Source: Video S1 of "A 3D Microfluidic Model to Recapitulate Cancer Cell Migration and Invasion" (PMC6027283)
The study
The authors build a PDMS microfluidic channel in which MX-1 cells, a human metastatic breast cancer line, are packed and perfused for 3 days to form a 3D aggregate. A collagen layer is then formed around the aggregate as a stand-in for basement membrane, and medium with 20% fetal calf serum is perfused through the side channels (0.02 mL/h) as chemo-attractant.

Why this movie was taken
It is the live recording of the assay, by transmitted light at 37 °C, with no fluorescent marker. There is a single panel with black borders. The rows of ovals are elliptical micropillars (30 × 50 µm, 20 µm gaps). The 200 µm wide central cell compartment lies between the two rows; a side perfusion channel lies above the upper row. The collagen layer is not labelled in the frames. No clock or scale bar is printed; the file name says 0–48 h, the methods say 45 h, and the frame interval is not given.

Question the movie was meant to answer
How do the cells behave over time, in shape, grouping and position relative to the pillars and side channel, when chemo-attractant is supplied?

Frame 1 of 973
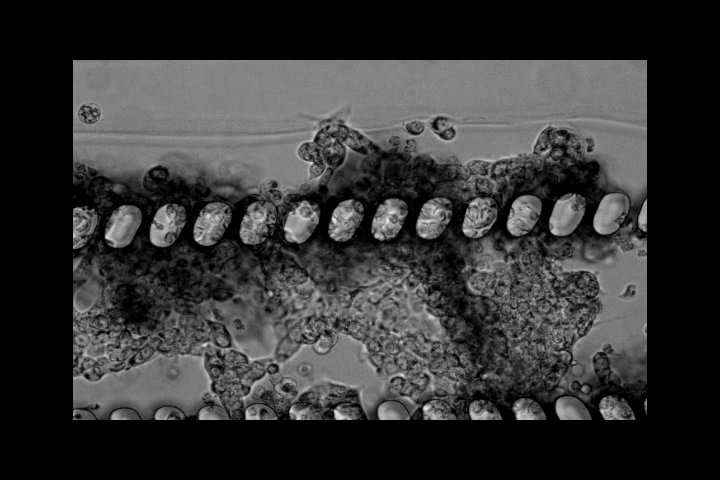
MX-1 breast cancer cells have been packed between two rows of micropillars and perfused until they hold together as a small model tumour. In epithelial tumours generally, cell-cell junctions keep such a mass cohesive, while actin-driven protrusions and matrix adhesions let cells at its edge pull outward, singly or as groups. Collagen around the aggregate stands in for the basement membrane, and serum in the side channel supplies growth factors and other attractants. The experiment asks whether cells respond by leaving, and whether they do so alone or together.

At the start the aggregate is cohesive but uneven. Cells are crowded into sheets and lobes with smooth, rounded borders, broken by cell-free spaces, and the dark zones along the pillars are probably several cell layers thick. Cells already lie on the side-channel side of the upper row, so position there cannot by itself count as invasion during the movie. One cluster there bears fine, pointed processes, probably protrusions gripping matrix, and a few rounded cells sit apart from the mass. The faint line running along the channel just beyond them may be the collagen edge. Cell outlines within the pillar ovals suggest that some cells lie above or beneath the posts. A single frame cannot show movement or its direction.

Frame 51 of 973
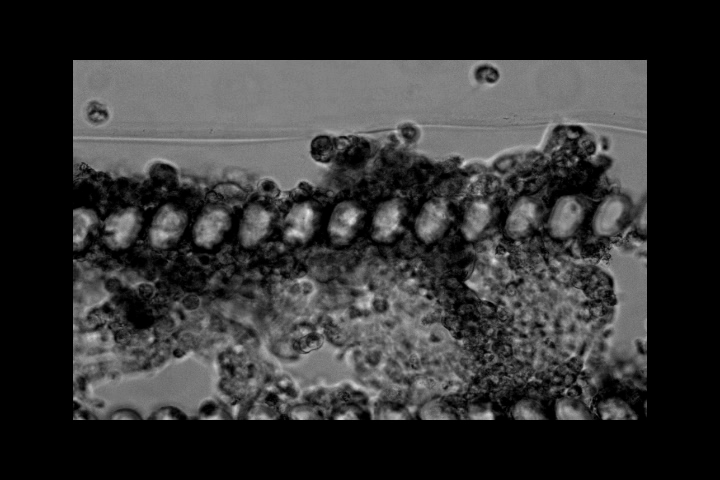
Roughly the first two and a half hours, if the frames are evenly spaced, show the aggregate remodelling as a cohesive mass, while a pair of cells that already lies apart from it moves farther away. The pair starts at the faint line beside the upper lobe and ends about 75–80 µm farther on, well out in the side channel. It stays together and rounded, and covers much of this distance in jumps of 10–20 µm between neighbouring images, with near rest between them. Weakly adhesive, amoeboid-like movement is possible, but so are pulses of flow or an elastic pull, although the lone cell elsewhere in the channel barely shifts. One pair cannot establish chemotaxis.

The cluster with pointed processes does the opposite: it rounds up, loses its processes and settles back against the mass. Its protrusions probably lost their grip while actomyosin tension and cell-cell adhesion compacted the group.

Within the cell compartment, the cells encroach on the central spaces and the right-hand lobe bulges slightly outward, consistent with collective spreading and rearrangement. Focus has softened, so blurred cell outlines do not show that junctions dissolved.

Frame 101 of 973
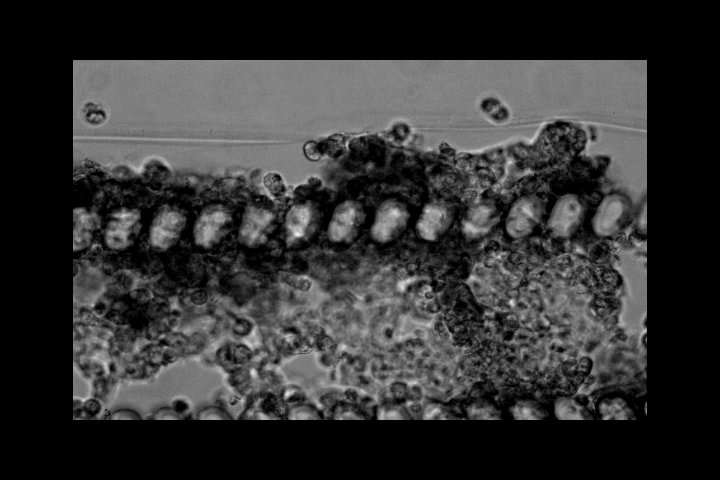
The pair of cells in the side channel reverses course, so its earlier outward trip was not the start of a sustained departure. It comes back about 40 µm toward the aggregate, again largely in jumps of 10–20 µm, then slows, turning as it goes and staying joined but outside the faint line. A faint thread trails from the pair toward the line early on, so a tether that stretches and recoils could explain part of this. The lone cell elsewhere in the channel hardly moves, so uniform channel flow is a poor explanation; wandering amoeboid movement or local flow remain possible. Either way, this argues against steady chemotaxis up a serum gradient.

The main mass stays cohesive. At the tip of the upper lobe, a rounded cell edges along the mass while remaining attached, as expected when adhesion lets cells exchange neighbours. Within the compartment, the right lobe bulges slightly further. Late on, a smooth-edged sheet on the left gives way to more distinct round cells, probably through local rounding and loosening, though a focus change may exaggerate it. No collective breakout is visible.

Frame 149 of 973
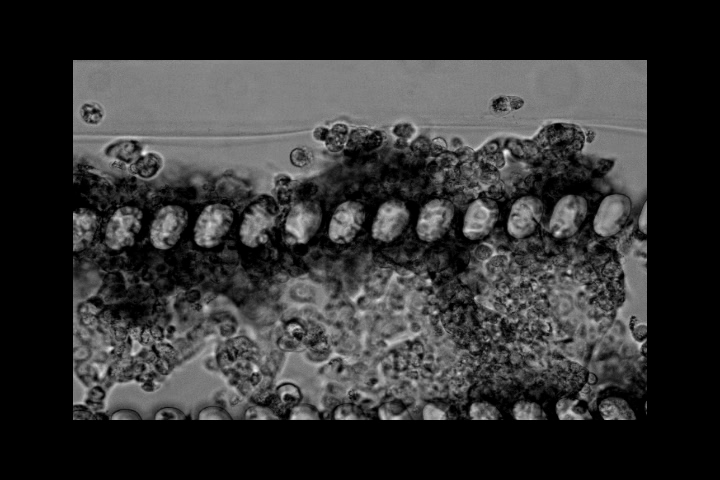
Attachment at the aggregate's outer edge is loosening locally, with cells leaving both singly and as a small group. On the left, a rounded cell lying against the mass and a second beside it emerge together, moving out about one cell diameter into the clear strip before the faint line, then pause there still touching. Weakened adhesion to the mass, with their mutual contact kept, would explain this, as would being squeezed out by crowded neighbours.

On the upper lobe, a round cell at the line probes outward: around mid-interval it leans across with a short pointed process, then abruptly draws back and rounds up, so this protrusion found no lasting grip. Late on, a rounded cell at the left tip of the same lobe detaches. It drifts back toward the pillars, away from the side channel, so release is not the same as chemotaxis. Its round shape suggests low adhesion rather than mesenchymal crawling.

The channel pair mainly rotates, with little net travel, and one partner tapers. Within the compartment, cells beside the lower gaps gather into a compact rounded cluster, probably through cohesion and contractility. Sharper focus exaggerates how separate the cells look.

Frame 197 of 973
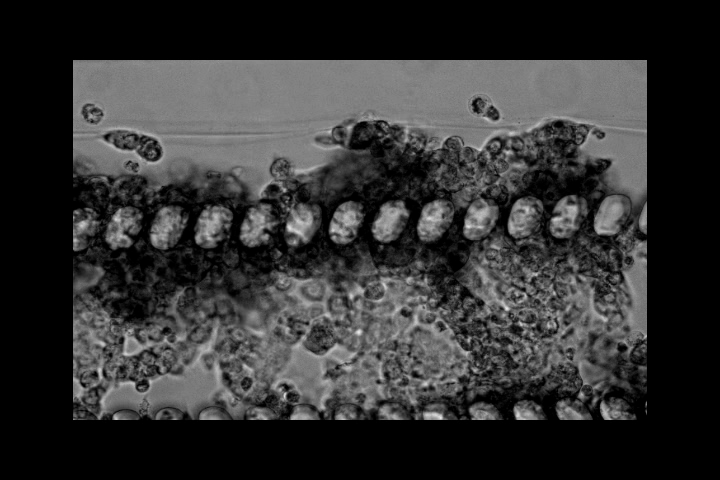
Cells at the outer edge change shape and exchange contacts, but most departures stay local or reverse. The left-hand pair becomes more elongated while its partners remain joined, and it shifts about 15 µm outward until one tapered end meets the faint line. This suggests renewed traction and retained cell-cell adhesion, but the pair has not clearly crossed.

The single cell that left the upper lobe drifts back to cells beside the pillars and lies against them by the end, so its release was temporary or it was still tethered. At the lobe's tip, loose round cells pack into a denser cluster while a spindle-shaped cell or process projects beside the faint line, probably from contractility with local polarisation.

The channel pair drifts along and slightly outward over the first two-thirds, then is displaced back by about 50 µm between two neighbouring images, at most about six minutes apart, and stays near its new place. Cells around it do not shift at that moment. So abrupt a step is too fast to read as crawling and points to a pulse of flow or a recoiling tether, which further weakens the case for chemotaxis. Inside the compartment, cells keep regrouping without a collective breakout.

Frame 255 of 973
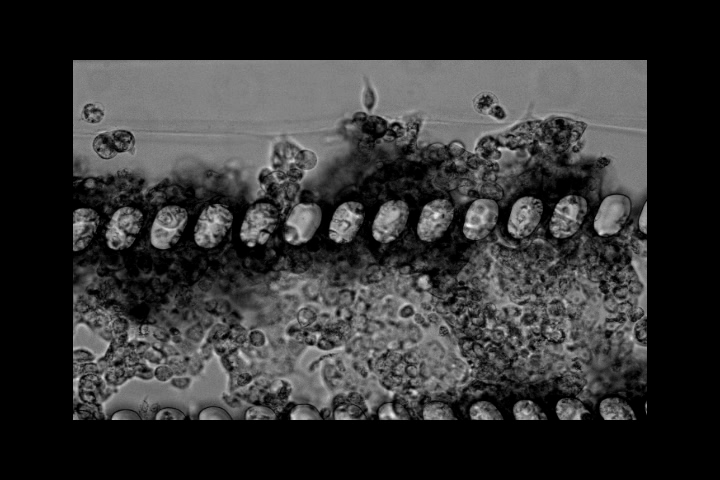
A cell at the tip of the upper lobe makes the most invasion-like move so far, pushing into the side channel. A short process with a knobbed end crosses the faint line early on and the cell body rises with it as a spindle. The front then briefly forks into two processes, and within a few images a single one remains and the cell leans that way. Its tip ends about 50 µm beyond the line, its rear still at or near the lobe. This suggests mesenchymal crawling, with competing actin-driven protrusions, adhesion and contraction, although one cell does not prove chemotaxis.

The lone round cell nearer the pillars lifts out of focus and slides nearly 100 µm along the clear strip within a few images, so its contact with the cells there was weak and its transport probably passive. Where it lay, a fine straight process and then a pointed, wedge-shaped cell emerge, and rounded neighbours accumulate into an outward bud of joined cells. The neighbouring pillar oval becomes clearer, so cells there may have fed the bud.

The left-hand pair loses its taper and rounds up, and the channel pair makes little net progress. Inside the compartment, the right-hand lobe finishes spreading over the last free floor in view beside it.

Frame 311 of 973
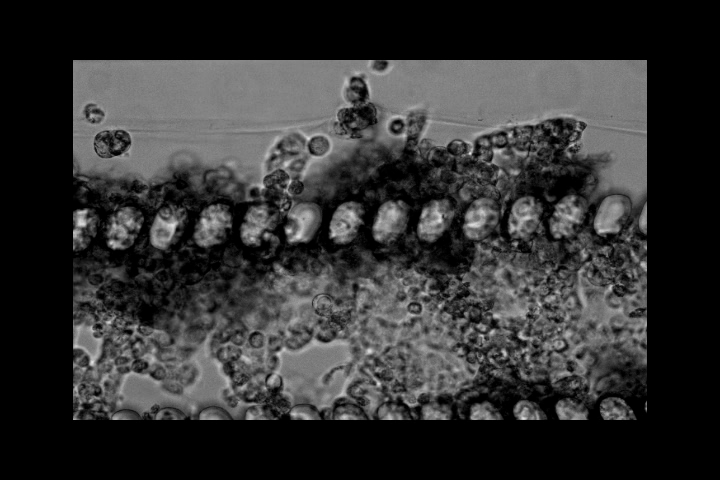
Tumour cells at the tip of the upper lobe now move out as a group, the clearest multicellular exit so far. The spindle-shaped cell shortens and rounds while the cluster behind it pulls away from the lobe and rises to the faint line. Around mid-interval, cells string out across it as a short chain; movement then slows, and the first cell separates toward the edge of view. Retained cell-cell adhesion with weaker attachment to the mass would explain this, probably with traction from the front, though pushing from behind or flow could help. The line slopes up to the cluster, so its cells may be deforming the gel. A column and one round cell stay behind, so the lobe yields only part of its edge.

The earlier channel pair vanishes abruptly, more like being swept away or out of focus than crawling. Inside the compartment, cells draw apart and widen a cell-free gap, consistent with contraction or loosening.

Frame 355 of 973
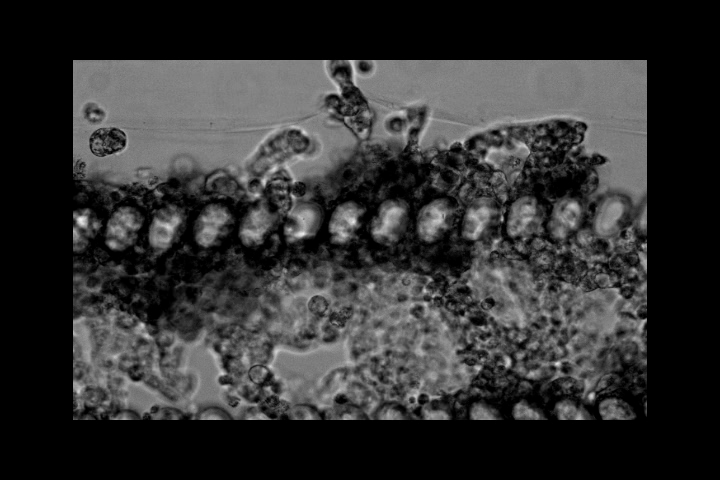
The breakout group keeps advancing slowly but stays partly linked to its source. Its leading cells gain about 25–30 µm into the side channel while the compact cluster behind them stretches into a chain. From early in the interval a process or follower cell lengthens behind it, and once focus shifts it appears as a tapered tail reaching to, or almost to, the lobe. So the group may never have fully detached, as my last note implied. The faint line now peaks at the group from both sides, which supports a deformable gel edge dragged or pushed outward, probably by cell traction.

The cell that had separated ahead returns into view and settles beside the chain, so its departure was not sustained. Farther left, a round cell joins the bud near the pillars, projects from its tip, then is drawn back in as the bud compacts and finally elongates, consistent with strong cohesion and contractility. The late focus change exaggerates the sharper detail in the mass.

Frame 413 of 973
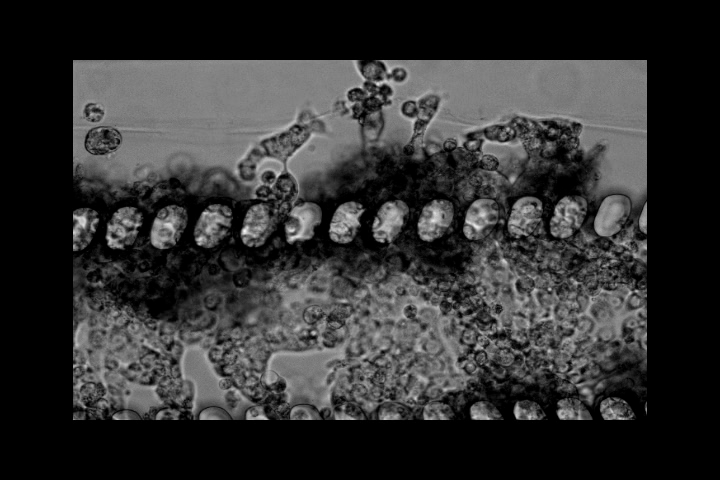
The upper lobe now sends out several strands of joined cells, so collective protrusion is spreading rather than resting on one breakout group. The bud near the pillars slims into an elongated chain, still tied to its source by a narrow stalk. Late on, its leading tip flares where it meets the raised faint line, as if a front cell were gripping the gel edge or an adjoining thread. The column left behind earlier also lengthens, reaching about 10 µm farther out with its round companion attached. Front traction with maintained cell-cell adhesion fits both, though pushing from behind could contribute.

The breakout group swings sideways by roughly 30 µm with little clear outward gain, and its chain loosens into a grape-like cluster of round cells. Its broad, two-stranded tail still reaches the lobe, supporting a tethered group rather than full escape. Farther right, rounded cells collect at the lobe's edge, while the original left-hand pair barely moves. Inside the compartment, cells advance across the left-hand gap, closing roughly a quarter of its area and leaving a narrow slot and a small remnant, so spreading there is real even though sharper focus exaggerates other detail.

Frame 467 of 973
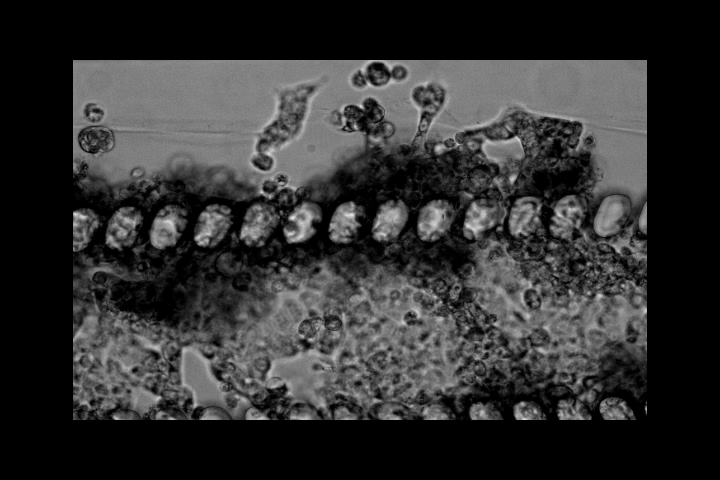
A joined strand of tumour cells now breaks free, the strongest evidence yet for collective detachment. By about mid-interval its stalk thins to a thread and disappears, and its forked leading end loses the fine link to the breakout group. The strand swings outward, and its outermost tip ends about 30 µm farther into the side channel, beyond the faint line. Its rear cell swings back against the cells by the pillars, then separates near the end, leaving a visible gap. Strong cell-cell adhesion within the strand and tension across a weak attachment would explain this; traction and elastic recoil may both contribute.

The breakout group splits while the stalk is thinning. Three leading cells stay outside together while the cluster behind recoils 15–20 µm toward the lobe, still tethered. The raised line fades between the strand and the cluster but stays raised on the side of the neighbouring column, so tension through a shared thread or gel edge is probably released only in part.

The neighbouring column draws its round companion into a compact head and extends slightly on a slender stalk. Farther right, lobe cells part around an opening but remain bridged.

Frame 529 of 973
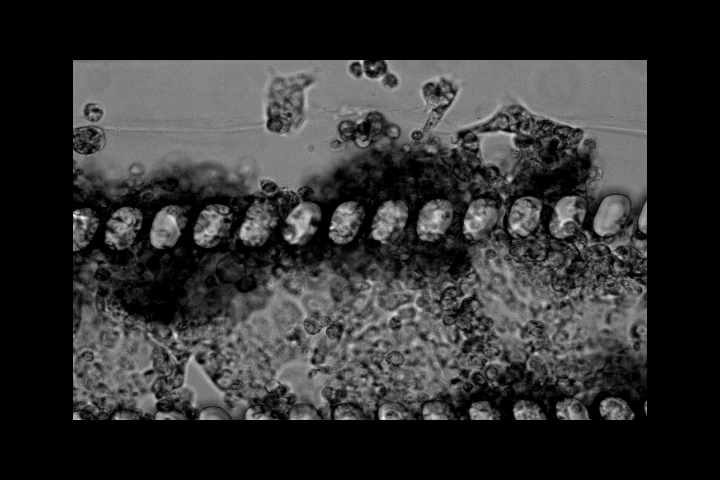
The detached strand now contracts into a compact group, finishing its exit by hauling in its rear. The trailing cells hold their place through most of the first half, then move forward about 25 µm within roughly half an hour around mid-interval and another 10 µm more slowly, while the front advances only about 10 µm. A group over 100 µm long shortens to roughly 70 µm. Its rear now reaches the faint line's level, with nearly all of it on the channel side. Pointed corners persist, suggesting it still grips gel or threads; actomyosin contraction against those anchors, with strong cell-cell adhesion, would explain so sudden a rear-led move better than chemotactic advance.

Other groups diverge. The breakout cluster sinks another 10–15 µm and flattens toward the lobe, while its three former leaders rotate and drift slightly outward, partly out of view. The neighbouring column leans away and its stalk lifts from the lobe, perhaps held only through a round cell at its base. Farther right, the opening widens and the cells bridging it stretch into a thinner arch, as tension would produce. Inside the compartment, cells encroach on the lower gaps.

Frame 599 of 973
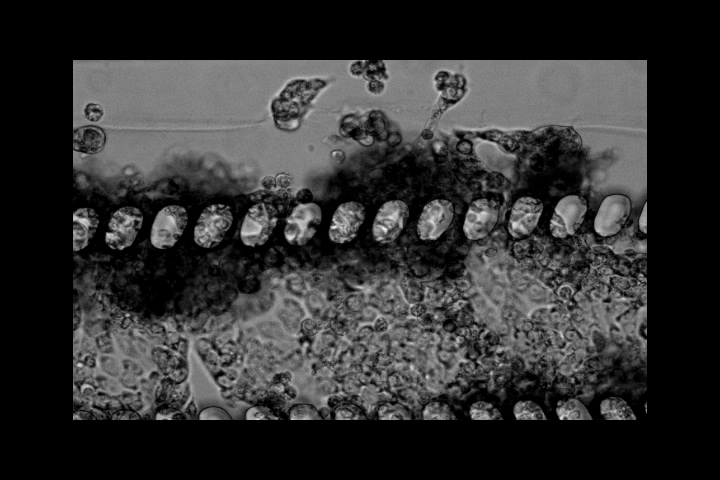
The outer edge of the right-hand lobe now pulls back, so the cells bridging its opening were not starting a lasting exit. The arch first keeps its peak. Around mid-interval its cells sink away from the peak, leaving a thin pointed extension that vanishes late as the arch flattens. Its top drops about 30 µm, the opening shrinks and the cells gather into a smooth dome at the lobe's far corner. A front attachment letting go under actomyosin tension, with cell-cell adhesion drawing the bridge in, would explain this order. Beneath, cells also withdraw across one pillar, clearing much of its oval.

The detached group remains together but gains little ground: it narrows, fans into a triangle, then leans over as a smooth-backed wedge with one tapered tip. It is probably still pulling on anchors without advancing. The neighbouring column reaches roughly 10 µm farther on its slender stalk, while the breakout cluster stays near the lobe. Retraction and protrusion therefore coexist along one edge, arguing against a uniform response to serum.

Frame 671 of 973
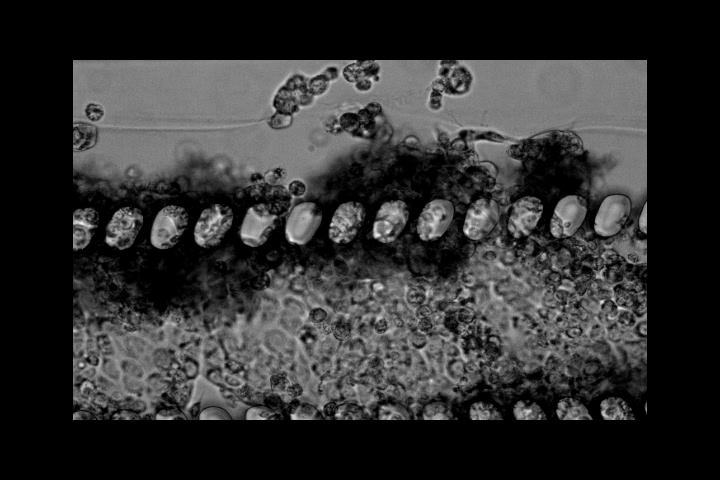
The tumour cells in the neighbouring column now break away as a group, a second collective detachment by the same rear-led route as the first. The head stays almost still on its stalk until past mid-interval; then the stalk parts from the lobe and shortens into a beaded tail, its rear drawn forward about 25–30 µm while the head gains perhaps 10 µm. Elastic recoil and contraction, with adhesion holding the cells together, fit this better than sustained crawling.

The earlier detached group first stretches toward the three former leaders, nearly meeting them, then becomes a chain of rounder cells with its rear still at the faint line. Contractility probably rises as spreading relaxes, without full separation.

On the right, the bridge thins to a spindle cell tethered by a thread, indicating tension. Cells withdraw from one pillar as a round cell appears beside it. Inside, cells close much of the left wedge-shaped gap, so spreading continues there.

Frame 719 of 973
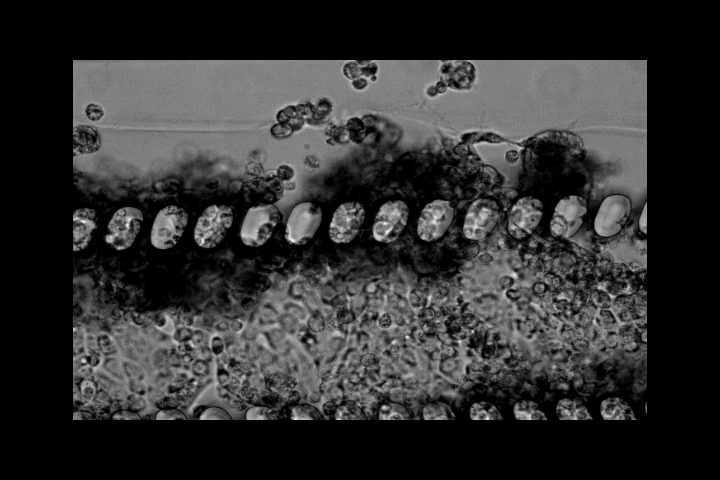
The first detached group now gives back ground, so its exit was less final than I implied when I described it hauling in its rear. Its leading cells sink about 35 µm toward the aggregate, mostly in the middle of the interval, while its rear drops only about 10 µm, and the chain shortens and swings flatter across the faint line. Release at the front with contraction or elastic recoil toward a retained rear anchor fits this. The tethered breakout cluster also settles 10–15 µm, leaving the two groups nearly touching, perhaps through shared gel tension.

The second detached group differs: its beaded tail is drawn in and swings sideways as its head compacts into a rounded cluster, so it stays outside.

On the right, the spindle cell holds its thread while the dome beside it tightens; a lone round cell below probably separated from its flank. The left-hand pair loses its corners and rounds up. Cohesion and contractility outweigh outward advance here.

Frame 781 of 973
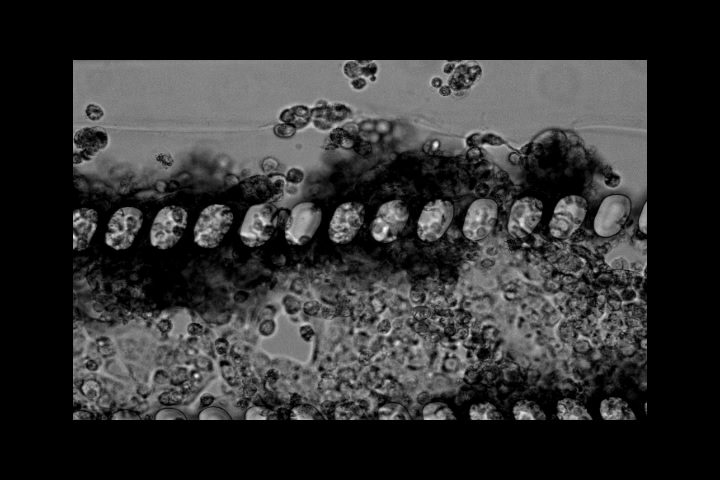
The spread sheet of tumour cells in the left-centre of the compartment tears open, so tension there now exceeds cell-cell or cell-floor adhesion. Spreading had by now covered nearly all the floor, so this reverses a long trend. Small angular gaps appear early, merge by mid-interval and keep widening to roughly 55–65 µm, leaving straight edges, a sharp corner and rounded cells at the rim. A second, smaller gap opens beside the dense zone, partly filled by round cells. Actomyosin contraction and local rounding or death of spread cells could both contribute.

Outside, the first detached group elongates along the faint line: its outer end swings about 25 µm toward the breakout cluster while its rear cell stays put, supporting a retained rear anchor. The second detached group narrows as small round cells loosen from it, so even this group is not tightly sealed.

Rounded cells come into focus off the dome's far flank and lie nearer the pillars. Ragged bodies, possibly dying cells, move in hops along the clear strip; one rests against round cells by the pillars, then shifts about 70 µm within a few images and stalls, suggesting passive transport.

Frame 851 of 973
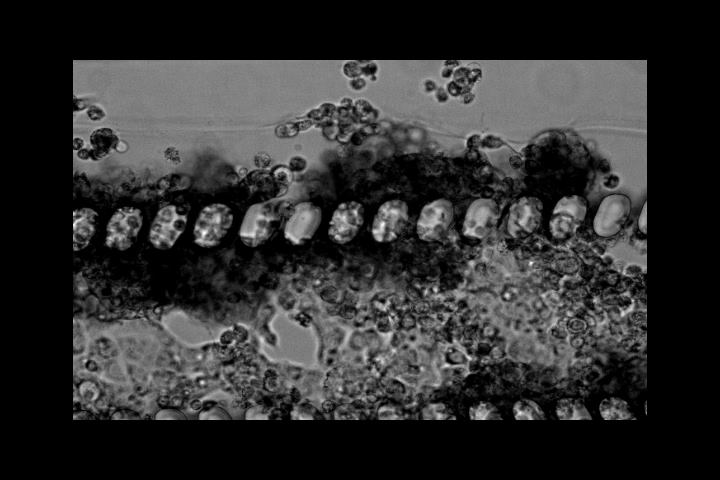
The spread sheet inside the compartment gives way at a second site, so tension or loss of attachment is no longer confined to one weak spot. A small gap already present at the edge of the dense zone clears as a round cell shifts off it, then lengthens into a smooth-edged opening about 60 µm long. The first hole grows only modestly. Rounded cells on the bridge between the holes draw together into a tight cluster, consistent with contraction and cell-cell adhesion, though death of spread cells remains possible.

Outside, the first detached group and the tethered breakout cluster now appear to join. Around mid-interval, round cells come up beneath the chain and pack against it while its rear end stays anchored, so some separation was reversible; shifting focus may exaggerate this contact. The second detached group instead loosens from a compact oval into distinct round cells that remain close, suggesting weaker cohesion rather than dispersal. The original left-hand pair turns dark and ragged and late on swells out a clear, round blister about 15 µm wide; such blebbing can mean high cortical contractility or a dying cell. The spindle cell and dome scarcely change, and the ragged body stays stalled.

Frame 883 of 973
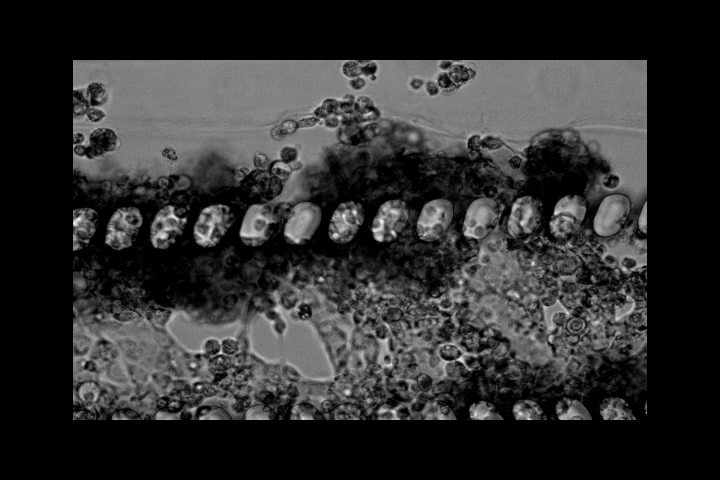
The spread sheet in the compartment is now failing at several places, as cells let go of the floor and of one another faster than they can cover the gaps. The holes open in turn. In the first half the smaller one lengthens toward its neighbour as the round cells on the bridge drop to its lower rim. From about mid-interval the first hole breaks through on its near side, going from about 60 to more than 90 µm across, and the cell bridge between them shrinks to a thin strip. A rim cell is left spanning the first opening, pear-shaped, with a fine thread to the far edge; this looks like a retraction fibre under tension. New angular gaps open among the cells to the right, so weakening is spreading. Contraction, falling adhesion and cell death all remain possible.

Outside, the second detached group partly regathers, several cells packing into a smooth, elongated cluster while others remain loose, which tempers my reading of weakening cohesion. The left-hand pair's blister shrinks, and round cells crowd into view beyond it. The first group stays beside the breakout cluster, its rear still anchored; the spindle cell scarcely moves.

